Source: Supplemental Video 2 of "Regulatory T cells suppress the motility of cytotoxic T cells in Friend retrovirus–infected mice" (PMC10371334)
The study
The authors use intravital two-photon microscopy in the tibial bone marrow of living, anaesthetised mice infected with Friend retrovirus, to follow virus-specific cytotoxic T cells (CTLs) and regulatory T cells (Tregs) during acute infection.

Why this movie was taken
It is a representative close-up for the analysis of CTLs and Tregs in the same tissue, 14 days after infection. The host is a DEREG mouse, whose Tregs express EGFP (green), here not depleted of Tregs. It received 1,000 virus-specific CD8+ T cells expressing tdTomato (red) on the day of infection; the host's own CTLs are unlabelled. The EGFP signal is weak, so Tregs look smaller than CTLs. Software adds a green surface around a Treg when it is scored as less than 3 µm from a CTL, and a yellow track of that Treg for as long as this holds. A title card comes first. Stacks were taken at intervals of 1 min or less; playback is 5 frames per second; the printed clock ends at 30:00. Scale bar 20 µm.

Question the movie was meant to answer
How are Tregs and CTLs positioned relative to each other over time, and do they come into contact; if so, for how long?

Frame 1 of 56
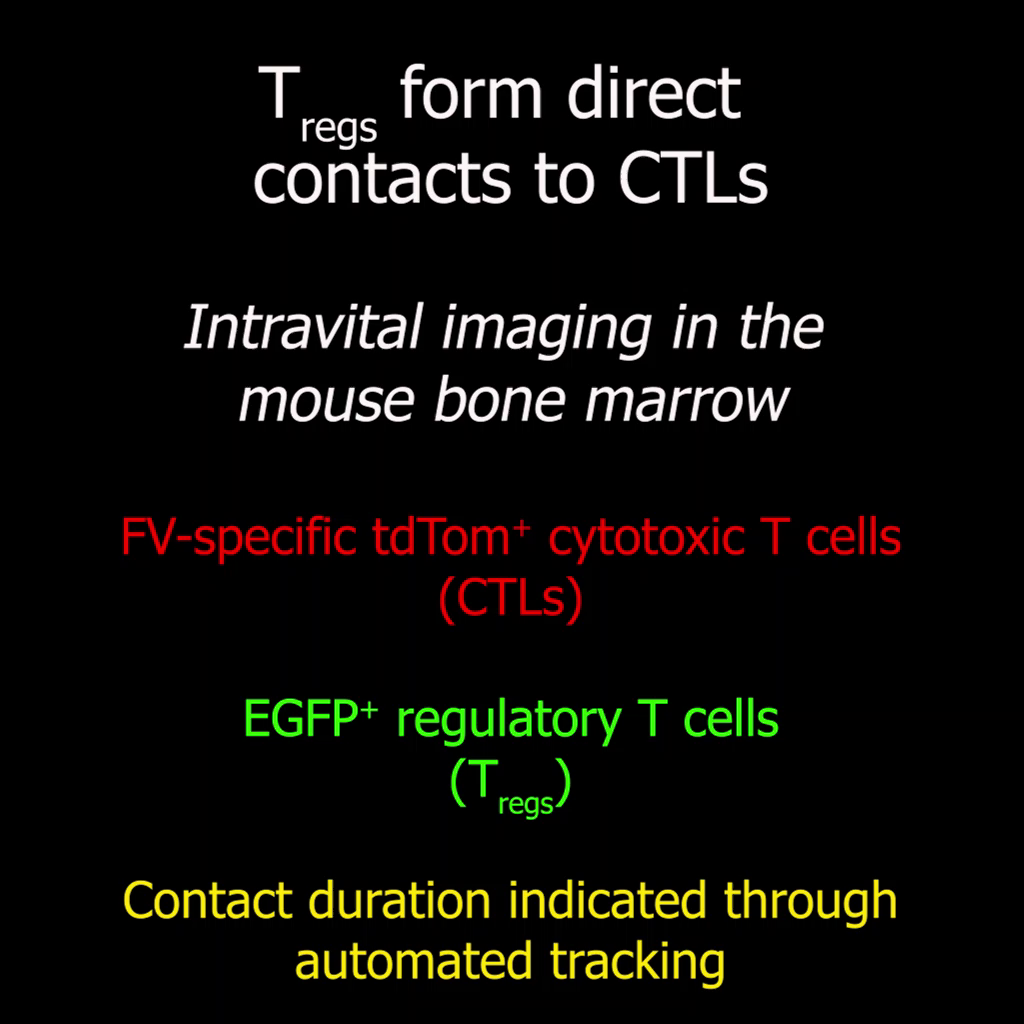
In the marrow of a Friend virus-infected mouse, two T cell populations with opposing jobs share crowded tissue. Virus-specific CTLs crawl between haematopoietic cells, scan MHC class I for viral peptide and kill infected cells through granzymes and perforin. Erythroblasts make up a large share of infected marrow cells at days 4-7, but from day 14 myeloid cells dominate [PMC6381274]. The 1,000 transferred tdTomato cells must have multiplied greatly to be readily found by day 14. Foxp3-positive Tregs, which report their identity through EGFP in DEREG mice (a few lack it [PMC2727466]), restrain such responses. Tregs expand during acute infection, and removing them raises CTL granzyme content and lowers viral load [PMC2727466], whereas too few Tregs lets T cells damage the marrow [PMC2631611].

How they suppress matters here. Tregs can act at a distance, by consuming IL-2 or secreting cytokines, or through membrane-bound molecules that need touch or near-touch. The movie probes whether Tregs come within reach of CTLs and how long they stay. Proximity under 3 µm is compatible with contact but does not prove a synapse or suppression, and unlabelled host CTLs mean some encounters will go unseen.

No cells are shown yet: this is the title card, which asserts direct contacts. The state of the marrow, and that claim, must be judged from the coming frames.

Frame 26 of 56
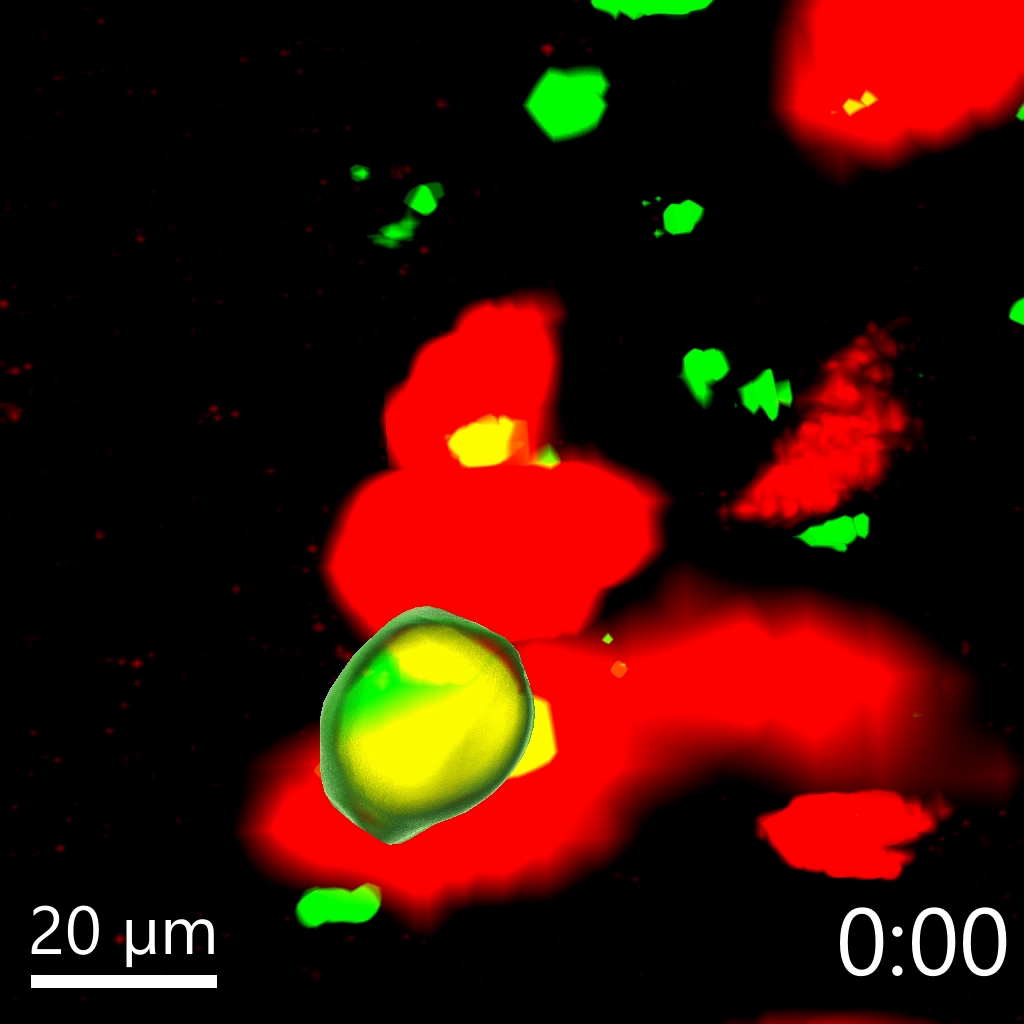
In this patch of infected marrow, Tregs and CTLs already share the same micro-neighbourhood when recording starts. One Treg lies against a group of abutting CTLs, where two of their bodies meet, and is scored as within 3 µm. The encounter began before 0:00, so any duration measured will be a minimum. From there the Treg could act on more than one CTL, by membrane-bound molecules or by local competition for IL-2, but a single time point shows neither.

The tdTomato masses reach tens of micrometres, too large for single T cells, so several CTLs are probably merged by bright display; their edges are not exact membranes. CTLs may gather here around infected cells or after local division.

Other, smaller EGFP-positive bodies, probably dim Tregs, sit apart from CTLs. A few overlap CTLs without being scored, perhaps because they lie at another depth. Proximity is therefore selective at this moment, though chance crowding remains possible.

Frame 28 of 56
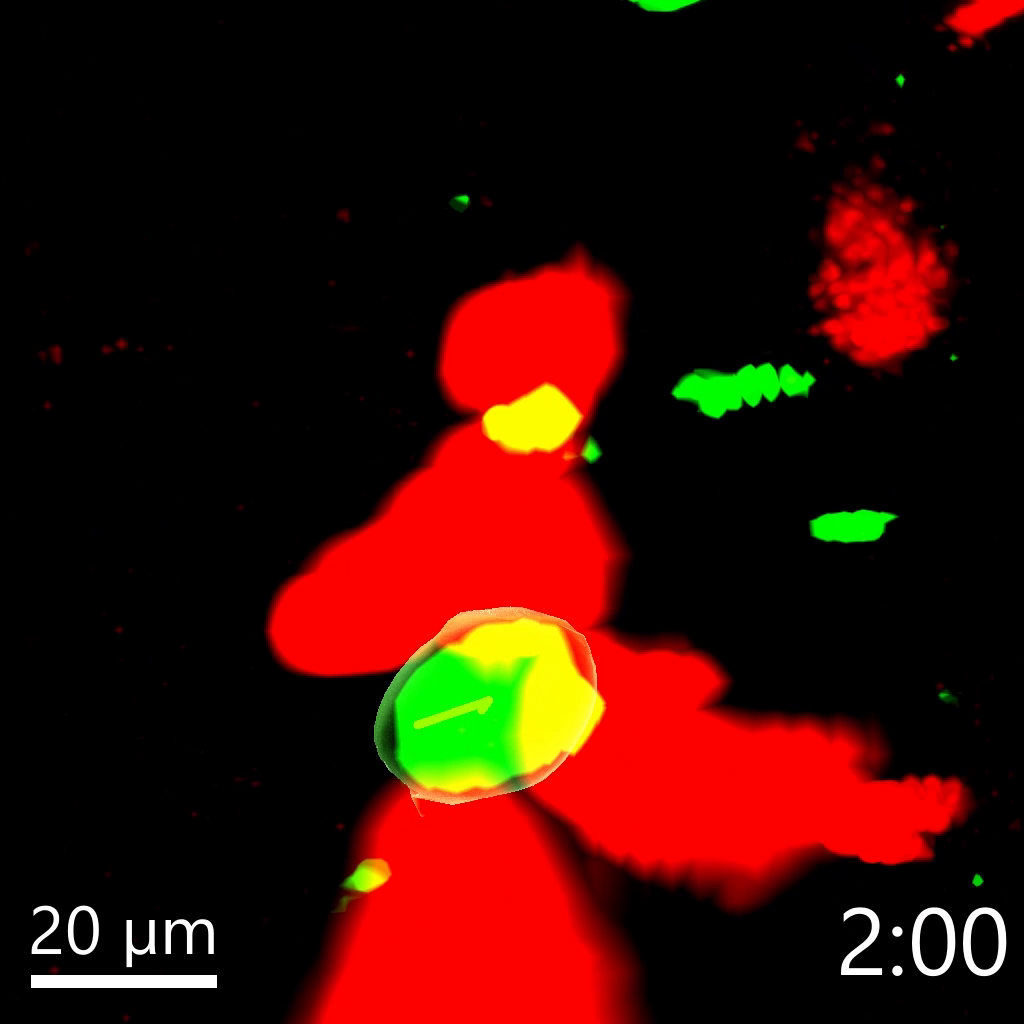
The Treg keeps its place at the CTL junction while the CTLs around it rearrange, so the encounter now spans at least two minutes. It is scored as close at each time point, and its track covers under 10 µm, part of which may be tissue drift because neighbouring bodies shift the same way. That fits a Treg held by adhesion or boxed in by neighbours, but cannot separate the two.

The CTLs are livelier. The one above the Treg pushes out a lobe on one side and by 2:00 has lost the bulge on the other, as expected from actin-driven crawling. Below it, the CTL mass is recast at each minute, too fast to follow individuals. The Treg may therefore be staying near a CTL cluster while its partners change.

At 1:00 EGFP falls across the whole field: the small bodies nearly vanish and the Treg itself shows less than half its former area, then most return at 2:00. That is a lapse in detection, and no sign that cells left. It shows how near the detection limit the small bodies lie, so I was too confident in calling them Tregs; some may be autofluorescence.

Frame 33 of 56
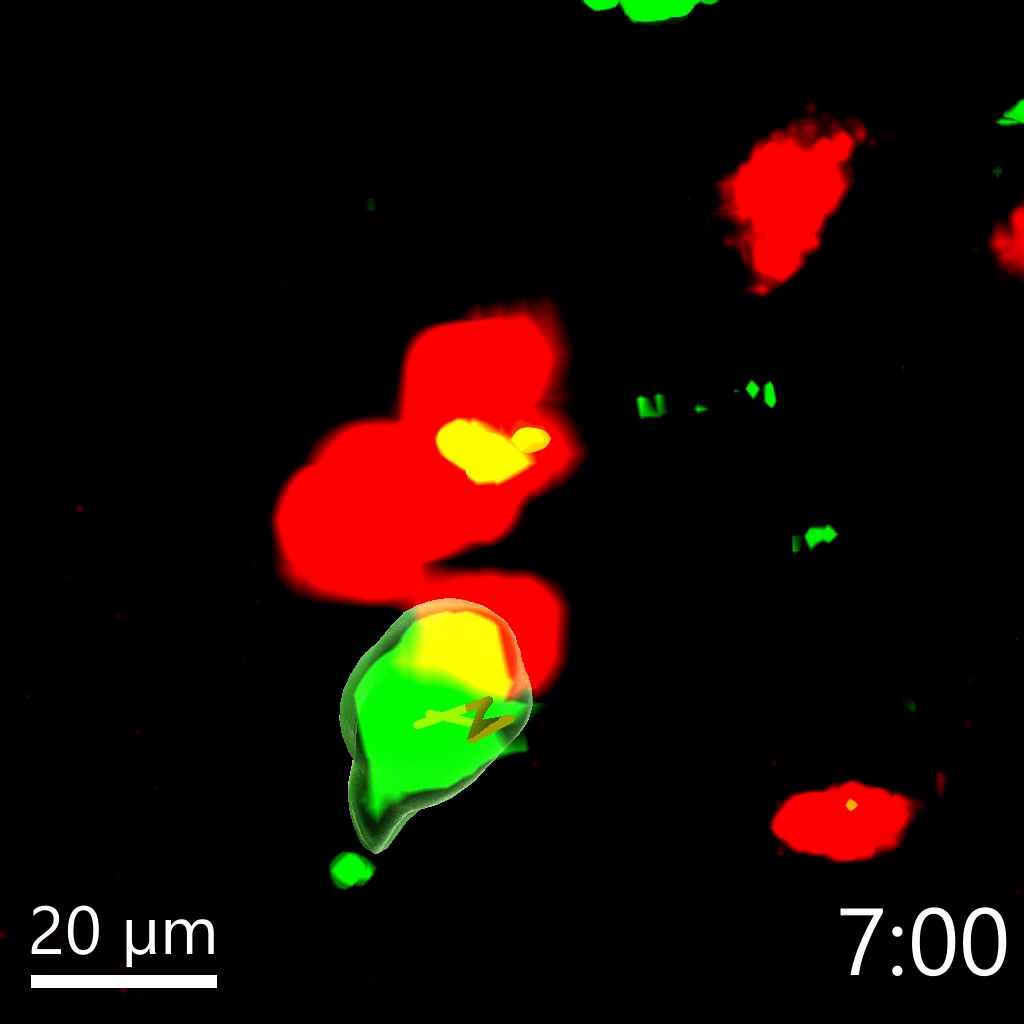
The Treg remains with the upper CTL group while other CTL signal beside it disappears, so the encounter now lasts at least seven minutes. It is scored as close at every time point, and its track zigzags within about 10 µm. The large CTL masses below and beside it are gone by 5:00, yet the Treg does not follow them. This refines my idea of changing partners: one association persists while others are brief. Those masses shift tens of micrometres per minute, faster than T cells usually crawl, so different cells or depths may be involved.

By 6:00 the CTL group has two lobes facing the Treg, and at 7:00 the nearer lobe is almost cleft from the rest, still against the Treg. It is probably a separate CTL emerging from the merged mass. The Treg also tapers away from it at 7:00, perhaps forming a uropod or protrusion, but one time point cannot settle this. Sustained apposition would allow contact-dependent suppression; no loss of CTL function is measured here.

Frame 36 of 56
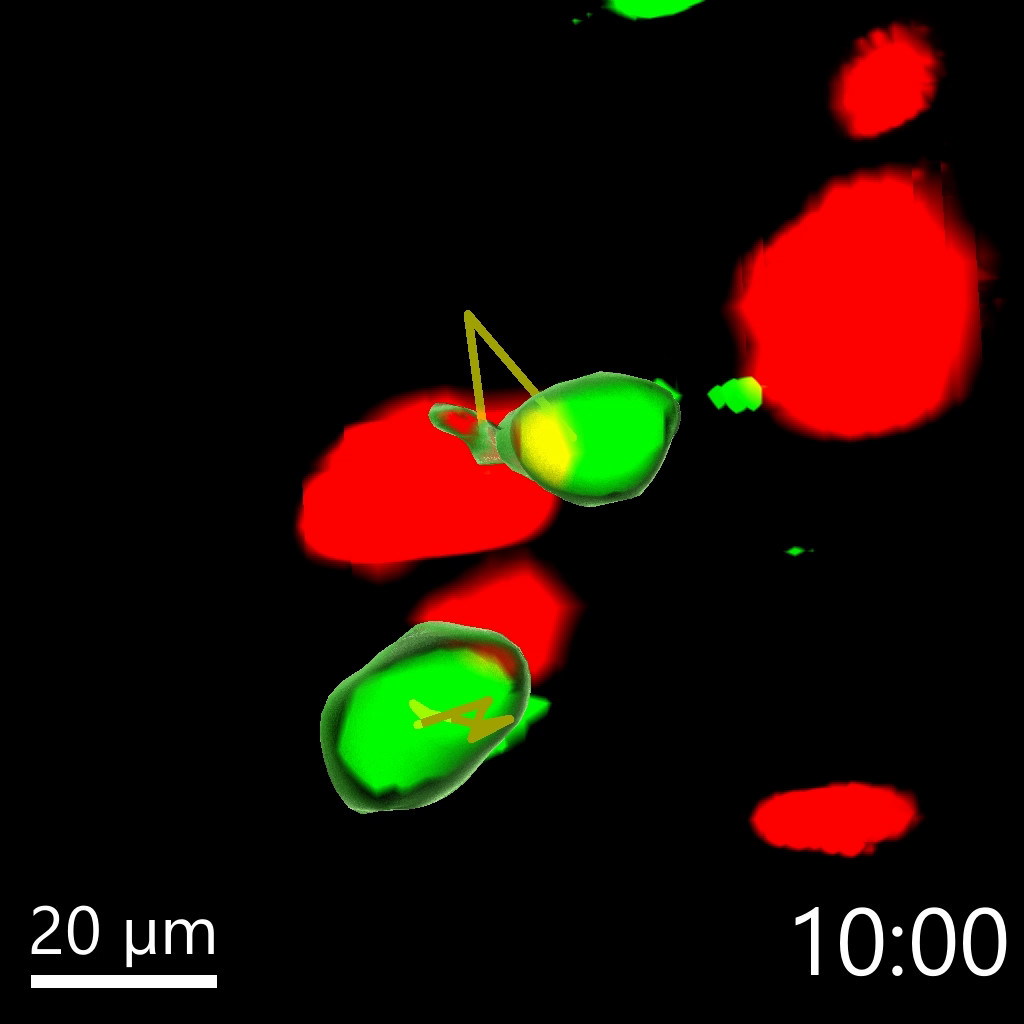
A second Treg encounter is now scored on the upper CTL, so close association is not confined to one cell in this tissue. The small EGFP body on this CTL's flank is not new: EGFP has appeared there on and off since 0:00, but it is first scored within 3 µm at 8:00. At 9:00 a full-sized Treg appears about 20 µm away, and the software joins it to the flank body through a third, small one. By 10:00 the full-sized Treg has moved about 24 µm and lies against the CTL, while a thin tail of the scored surface still reaches the flank body's site. A Treg arriving beside a dim body that was already there explains this better than one cell stretching and recontracting. The 12-17 µm steps of the track therefore mix two objects and do not measure crawling.

The first Treg stays put and scored, now for at least ten minutes. Its CTL is clearly separate from 8:00, supporting the idea that it emerged from the merged mass. The Treg's taper is gone by 8:00, so it was transient rather than a stable uropod, and its overlap with the CTL shrinks: proximity persists while the apparent interface changes.

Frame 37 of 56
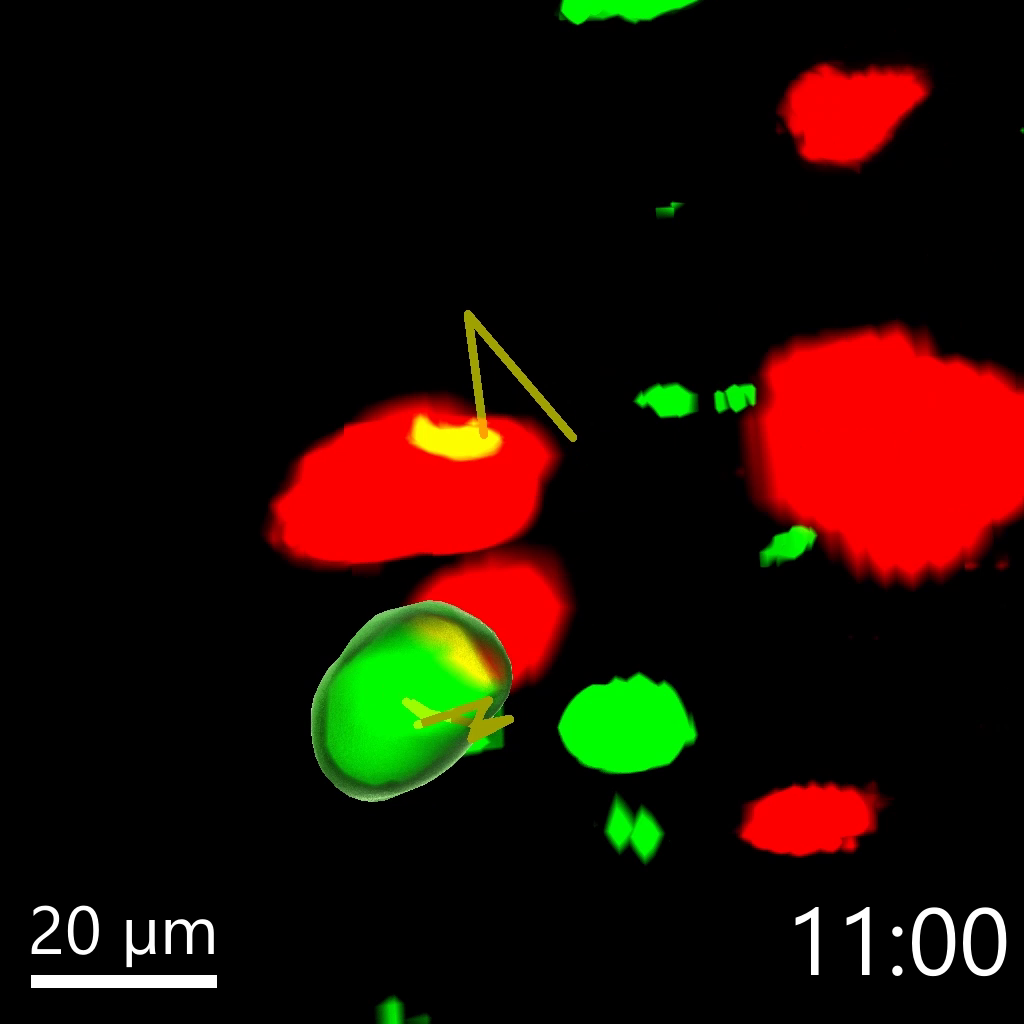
The two encounters now part ways: the full-sized Treg leaves the upper CTL after its scoring at 8:00-10:00, while the first Treg stays. A Treg of similar size, unscored, now lies beside the first one, about 32 µm from where the full-sized Treg was. Friend virus-specific CTLs at this stage average near 7 µm/min [PMC11089113], so this would be a fast step for a T cell. Still, exactly one such body has been present at each of the last three minutes, each time displaced by more than 20 µm, so one rapidly travelling Treg that touched the CTL in passing is a good explanation. A different Treg arriving from another depth remains possible.

The small EGFP body still overlaps the upper CTL where the second track began, as it did before 8:00. This supports two objects joined by the tracking, and its lack of scoring suggests a gap in depth or a signal too faint to segment.

The first Treg stays against its CTL for at least eleven minutes, and their overlap widens again. The apparent interface therefore fluctuates without the pair separating, consistent with adhesion or confinement.

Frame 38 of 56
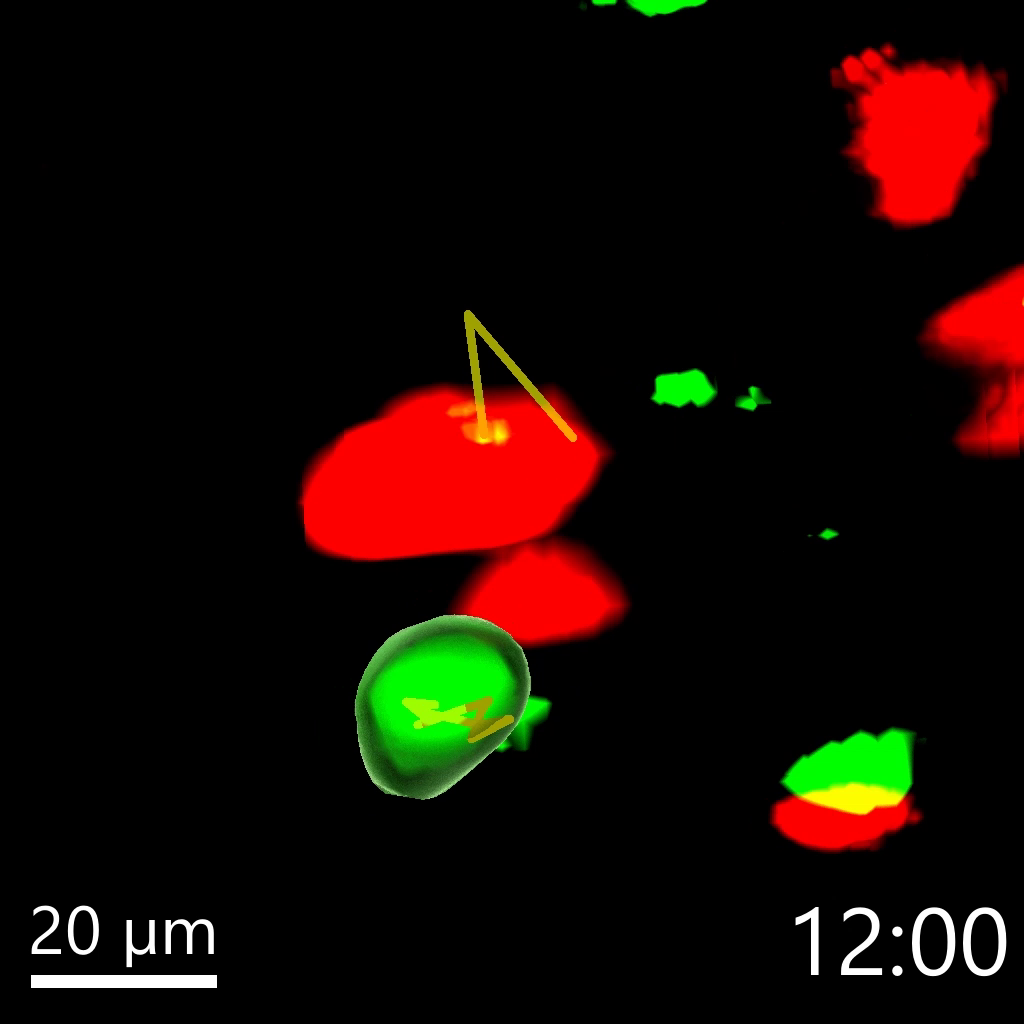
The first Treg holds its place beside its CTL for a twelfth minute, but the interface narrows again. The CTL flattens and now only borders the Treg, with almost none of the overlap seen at 11:00, yet the pair is still scored. The Treg, both neighbouring CTLs and nearby small bodies shift by about 4 µm the same way, so nearly all of the Treg's step is tissue drift, fitting an arrested or confined cell.

The unscored Treg behaves in the opposite way. It is gone from beside the first Treg, and a similar body overlaps a small CTL about 22 µm away once drift is removed. This is the fourth minute in a row with one such body, each time more than 20 µm on, so a single fast Treg crossing the tissue is now the simplest reading, though separate cells at different depths remain possible. The absence of scoring suggests a gap in depth from this CTL. The large CTL mass nearby shifts by about 15 µm and is cut off by the field's edge, so it is leaving rather than breaking up. On the upper CTL, EGFP fades to specks, with no renewed second encounter.

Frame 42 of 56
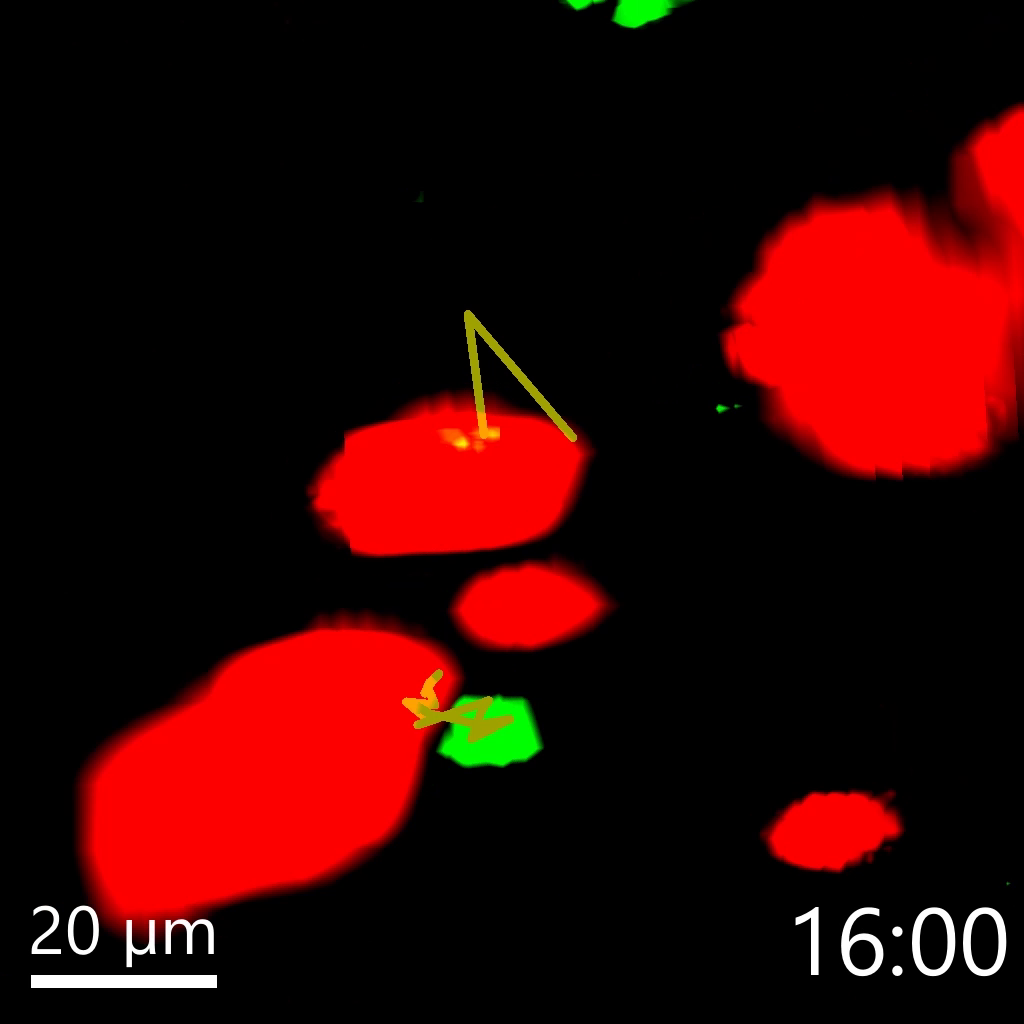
The first Treg stays beside its CTL through 15:00, then drops out of view and out of scoring at 16:00. From 13:00 to 15:00 it stays put and its overlap with the small CTL widens again, supporting adhesion or confinement, while the Treg lengthens by 15:00. At 16:00 the CTL stands alone in the same place. The Treg gave little sign of withdrawing, and the EGFP specks that had recurred elsewhere in the field fade at the same minute, so failed detection is likelier than departure. The small EGFP body left beside the site is unscored; it could be all that is detected of the Treg, or the separate body seen there earlier.

A large CTL mass, at the field's edge at 15:00, now covers the Treg's former site, its front about 40 µm further in. That is fast for a T cell, so it may also have risen into view, and it could have displaced the Treg.

At 13:00 a small EGFP body sits at the edge about 20 µm beyond where the travelling Treg was at 12:00, perhaps that cell leaving the field. An elongated EGFP body elsewhere overlaps a CTL without scoring. EGFP on the upper CTL flares at 14:00, then fades, so neither makes a new scored encounter.

